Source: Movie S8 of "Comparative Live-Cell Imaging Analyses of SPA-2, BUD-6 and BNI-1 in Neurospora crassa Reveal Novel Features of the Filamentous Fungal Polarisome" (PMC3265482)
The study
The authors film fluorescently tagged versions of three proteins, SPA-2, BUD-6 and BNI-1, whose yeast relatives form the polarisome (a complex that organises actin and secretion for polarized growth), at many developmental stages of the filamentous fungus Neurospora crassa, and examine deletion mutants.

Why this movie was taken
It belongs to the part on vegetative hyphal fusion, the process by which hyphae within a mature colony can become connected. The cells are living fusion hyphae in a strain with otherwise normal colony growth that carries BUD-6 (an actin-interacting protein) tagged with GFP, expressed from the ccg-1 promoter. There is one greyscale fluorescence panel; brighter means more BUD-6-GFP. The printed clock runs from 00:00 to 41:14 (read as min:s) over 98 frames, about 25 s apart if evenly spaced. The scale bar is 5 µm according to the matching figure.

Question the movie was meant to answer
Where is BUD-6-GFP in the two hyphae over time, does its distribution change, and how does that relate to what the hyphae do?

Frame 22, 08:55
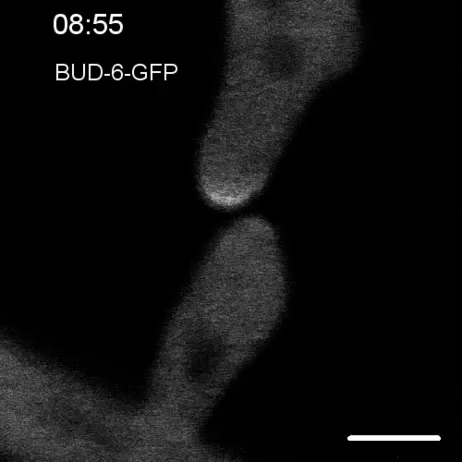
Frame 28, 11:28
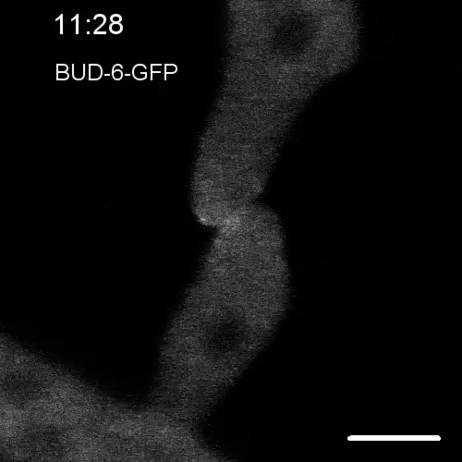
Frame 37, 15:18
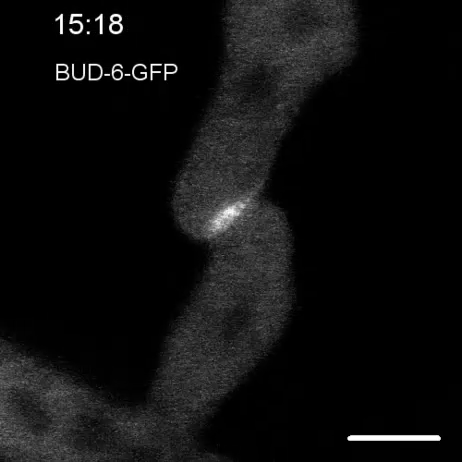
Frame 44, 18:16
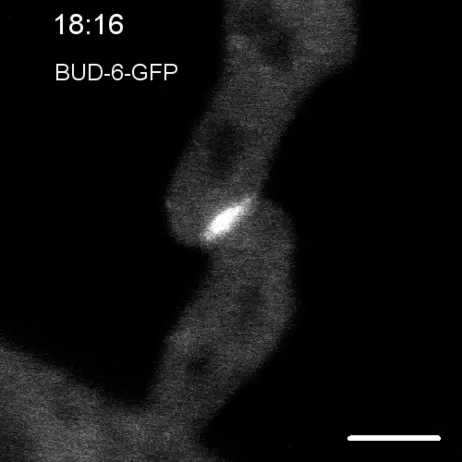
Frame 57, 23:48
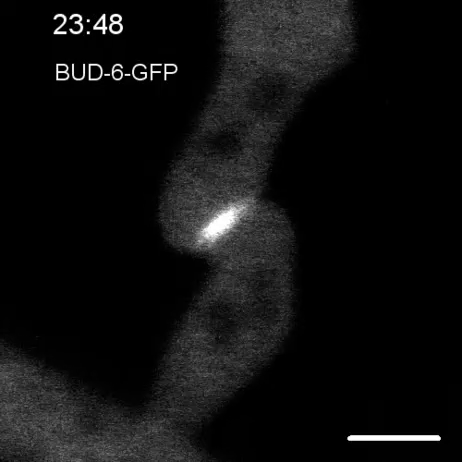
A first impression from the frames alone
The junction band pulses about every 3.5-4 minutes, which could be two alternating cells summed at one interface. Seen: after contact the band does not rise smoothly. It is clear at about 11:03, patchy at 12:45, bright at 15:18, weaker near 16:09-16:34, maximal at 18:42, about 40% lower by 20:24 and recovered by about 22:57. The maxima are about 3.4-4.3 min apart. Before contact the upper cap is strong near 02:07 and again from about 06:48 to 09:21, while the lower cap dominates near 04:15-04:40. One tip's cap therefore recurs in roughly 7 min. Known: MAK-2 and SO alternate out of phase in germlings with a cycle of about 8 min. Inference: if each cell keeps its slow cycle after contact and the two stay out of phase, the unresolved pair of cortices would pulse at about half the single-cell period. The polarity oscillator would then survive contact instead of switching off. There are few cycles, the peak saturates, and focal drift could contribute.

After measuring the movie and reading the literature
Fusion-site BUD-6 brightens unevenly, without a steady beat
In one filmed pair of touching fungal hyphae, the polarity protein BUD-6 builds up at the junction in uneven surges rather than smoothly, but no regular beat was detected and nothing shows that the two cells take turns.

This is one fusion event, without a repeat at useful frame rate, a second colour or a z-stack, so the decisive test of the first reader's idea cannot be run here. The tests that could be run went against it.

When the two hyphae touch, BUD-6 leaves its apical caps and gathers as a bright bar. The bar does brighten unevenly: main maxima lie near 18.7 and 23.4 min with a trough about 23% lower, after smaller maxima near 11.1, 13.6 and 15.3-15.7 min. The steady 3.5-4 min beat is not there. Intervals are 2.6, 2.1, 3.0 and 4.7 min, and the reader's even spacing depends on omitting the 13.6 min maximum. Power at 3.3-4.4 min does not exceed a random-walk null (p = 0.74); an injected rhythm of log-amplitude 0.15 was found in 86% of trials, though one of 0.1 in only 46%. The dip at frame 36 is shared with the whole cell and is probably focus.

If the cells took turns, the main maxima should lie on opposite sides of the junction. Both come from the upper flank (1009 and 993 against 367-487 just after), while the lower flank stays at 557-819. Some results point the other way: the growth before the first hump is on the lower side, intensity correlates more with the lower edge than the upper, and one uncorrected flank lag reaches -0.55. These shifts are near optical resolution. The upper-flank surges begin and end within one frame, and the bar widens as it brightens, so a focal step across a tilted junction is a serious rival. Clipped pixels blur hump size.

Before contact the caps change hands once, lower at frames 9-13, upper from frame 16. The anticorrelation does not beat a random-walk null over the whole series (p = 0.13), and no tip completes a clean cycle, so no 7 min period was measured.

The paper describes a peak at attachment, then ring and loss; Figures 5, 2, 11 and 15 show no pulsing. Its other fusion movies are too sparse. An oscillator persisting at the contact point is already published for EOP-1, and HAM-5 oscillates in both hyphae together after merger, which opposes a half-period sum. Growth machinery alternating before fusion is known in Arthrobotrys.

Seen: uneven BUD-6 accumulation and one cap hand-over in one pair. Untested: whether the surges are recruitment or focus, and which cell supplies them. I judge irregular recruitment with focus and clipping contributing most likely.

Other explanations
1. Mainly focal change on a tilted junction plus clipping (about 30%). For: width-intensity link, abrupt one-sided surges, whole-cell dips at frame 36 and early frames. Against: whole-cell proxies do not track the two main humps. Not excludable without z-stacks.
2. Post-contact oscillator in one cell or in both in phase (about 10%). For: EOP-1 oscillates at the contact point; both main humps come from the same, upper, flank. Against: only 2 main maxima, a single interval, no excess power at 4.2-5.4 min (p = 0.58).
3. Two cells alternating and summed (first reader; about 5%). For, and against my reading: one hand-over before contact; first-hump growth begins on the lower side (frames 40-44) and ends on the upper; detrended band intensity correlates more with the lower edge (0.78) than the upper edge (-0.47, i.e. outward) over frames 37-60; one flank lag (lower leading by 6 frames) gives -0.55, uncorrected over 17 lags. Against: both main maxima fall on the same flank rather than opposite flanks; zero-lag flank correlation is only -0.15; no half-period rhythm; published fused hyphae are in phase. The shifts (4-5 px, about 0.25 um) are near optical resolution.
4. Bleaching or lamp changes: cytoplasm stays 41-50 grey levels without matching pulses.

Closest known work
Nearest: PMC13075794 (opened; EOP-1, N. crassa, 2026): alternates between tips with ~8 min cycle, 'continued to oscillate at the contact point', then synchronous after merger; also alternates in fusing hyphae. Same: oscillator persisting at a fusion site. Differs: EOP-1, not BUD-6; in phase afterwards.
PMC4238974 (opened; HAM-5/MAK-2): alternates before fusion; after membrane merger oscillation in both hyphae is coordinated for 30 min.
PMC10522335 (opened; A. flagrans): SofT, MakB, ChsB, Lifeact and growth oscillate before fusion, anti-phase between hyphae, ~103 s.
PMC3265482 (source, opened): same movie, no pulsing described.
Left as new: only that BUD-6 changes hands once between tips and accumulates unevenly, in one pair.

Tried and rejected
Checks failed on a code error and were rerun. The moment measure in a check was replaced because its upper reference included band signal. Spectra in three windows and three detrendings found no significant period (p 0.40-0.98). Registered band centre was uncorrelated with intensity (-0.05). The upper-cell width proxy failed in many frames; the junction notch drifted and was not used. Movie S2 tip areas are too coarse in time. My first statement that the lower edge hardly moves was too broad: it is steady from frame 44 to 60, but moves out during frames 40-44.

